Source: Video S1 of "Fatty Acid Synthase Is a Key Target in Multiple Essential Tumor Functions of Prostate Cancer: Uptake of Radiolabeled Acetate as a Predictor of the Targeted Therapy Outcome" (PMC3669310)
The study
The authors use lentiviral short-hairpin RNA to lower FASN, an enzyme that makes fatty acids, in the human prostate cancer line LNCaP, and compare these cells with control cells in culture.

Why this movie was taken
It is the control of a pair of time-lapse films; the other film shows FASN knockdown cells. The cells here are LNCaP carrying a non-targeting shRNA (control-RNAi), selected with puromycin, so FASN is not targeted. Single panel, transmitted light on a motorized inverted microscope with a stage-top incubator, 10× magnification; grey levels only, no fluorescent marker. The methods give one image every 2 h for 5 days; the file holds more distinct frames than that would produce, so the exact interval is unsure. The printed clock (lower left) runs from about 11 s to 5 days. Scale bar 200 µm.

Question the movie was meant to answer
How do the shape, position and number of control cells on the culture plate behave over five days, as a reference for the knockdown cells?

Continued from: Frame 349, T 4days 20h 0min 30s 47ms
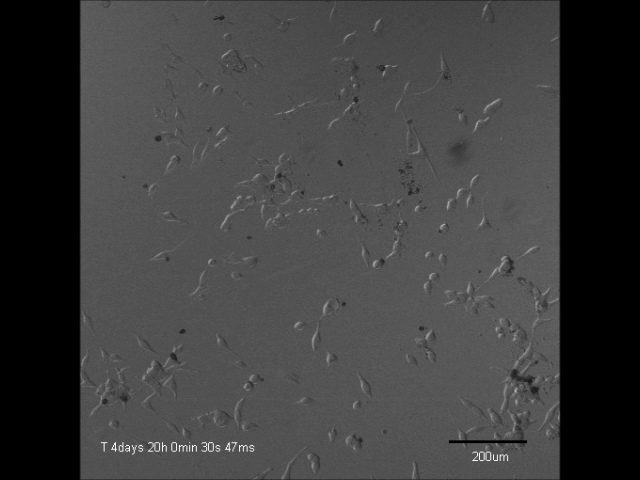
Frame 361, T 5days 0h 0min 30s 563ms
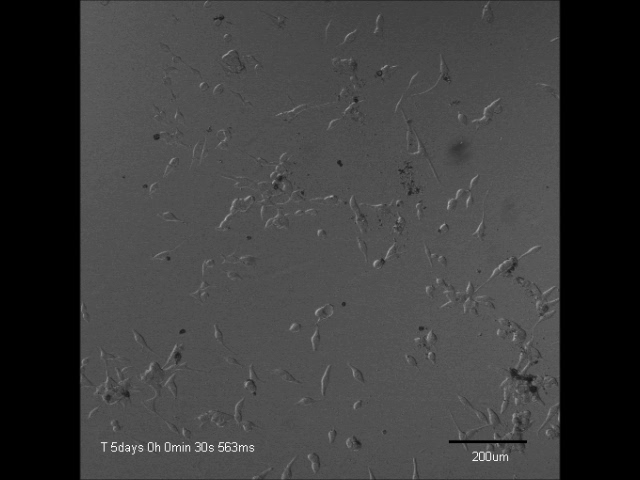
The control cells end the five days still dividing, regaining grip and crawling, with much of the plate open. Right of centre, a spindle that had rounded at 116 h is two small bodies at 117 h; one is a long spindle by 118 h while the other stays small and round beside an older neighbour. Rounding, splitting and re-spreading in that order make this a probable division. Just below it, another large rounded cell becomes two-lobed in the same hour, then a small sphere with a lens beside it, as daughters could. Part of the rounding seen earlier here was therefore probably mitotic.

Below the centre, a triangular cell doubles its length into a spindle by 118 h and shifts steadily by about 55 µm over the four hours, as expected when protrusion, new integrin anchoring and rear release follow each other. Of two touching cells toward the lower left, one spreads into a spindle by 118 h while the other stays round; daughters could do this, but so could a paired cell.

Contacts still turn over: the string below the centre loses its left-hand link and the curved chain opens, while two upper-right groups join. Overall, the reference behaviour is reversible attachment, dispersal alongside persistent clumps, and continuing proliferation that stops well short of confluence.

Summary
LNCaP control cells balance adhesion to the plate against adhesion to one another. Integrin grip, actin protrusion and cadherin contacts probably set that balance, though none is labelled. The cells begin as spheres, singly or in small groups, and more groups settle from the medium up to about 5 h. During the first 16 h they mostly join into clumps; from about 13 h some flatten. By 30 h spindles and triangles are common, and by 45 h many stay spread, yet cells that had held their corners for hours can still round up, as at 52–53 h. Between 56 and 71 h multicellular strings form, break and re-form. Division is visible from 36 h onward: a cell rounds, becomes two half-size spheres within about an hour, and the daughters usually re-spread within a few hours. Some daughters crawl apart, as after the 76 h division (roughly 200 µm by 95 h); others stay joined, as after the 84 h one. By 120 h free spindles coexist with branched clumps and a few spheres, and much of the plate remains open. Attachment, crawling and division therefore overlap, with no fixed final arrangement.

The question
The movie answers shape and position clearly, and number partly. Control cells change from spheres (11 s) to a mixture with many spindles (30 h) and then to mostly spread cells (55–120 h). They do not form a uniform layer: they crawl, link and separate, giving both scattered cells and persistent clumps (96 and 120 h). Separate cells and clumps fall from about 70 to under 60 as they merge by 10–15 h, then rise to about 80 at 55 h and about 125 at 120 h, some debris included. Well-supported divisions are spread over the film, near 36, 53, 63, 76, 84, 98, 102 (two cells) and 106 h, with further likely ones near 42, 51, 78 and 117 h. The growth rate is still uncertain, because early arrivals, merging and overlap in clumps confound counts, and no single cell was followed through a full cycle. This is only the reference; any effect of FASN loss needs the knockdown film and replicates.

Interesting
1. Dark bodies and granular debris accumulate, often on cells and clumps; the dark area grows roughly fourfold between 50 and 120 h. They could be remains of dying cells, so net growth may hide turnover: one unspread sphere breaks up and almost vanishes at 26–27 h. Settled medium debris is an alternative. Confidence in the accumulation is high, in death low. Annexin V, a membrane-impermeant DNA dye and cell-free control wells would test this.

2. A sphere right of centre stays within about 10 µm of the same place from 20 to 112 h while neighbours spread and divide, carries a dark body from about 75 h, and is reached by a chain of cells by 116 h. It may be anchored but unable to spread, quiescent or dead. Confidence in its persistence is high, in the cause low. Viability, EdU and paxillin imaging would separate these.

3. Some cells carry long, thin processes at 96 and 120 h. These could be crawling tails or early neuroendocrine-like change, which LNCaP cells are known to show on androgen deprivation (PMC6911083). Tails are likelier, because several retracted and some formed between daughters moving apart; confidence is moderate. Neuron-specific enolase staining with and without added androgen, plus faster imaging, would help.

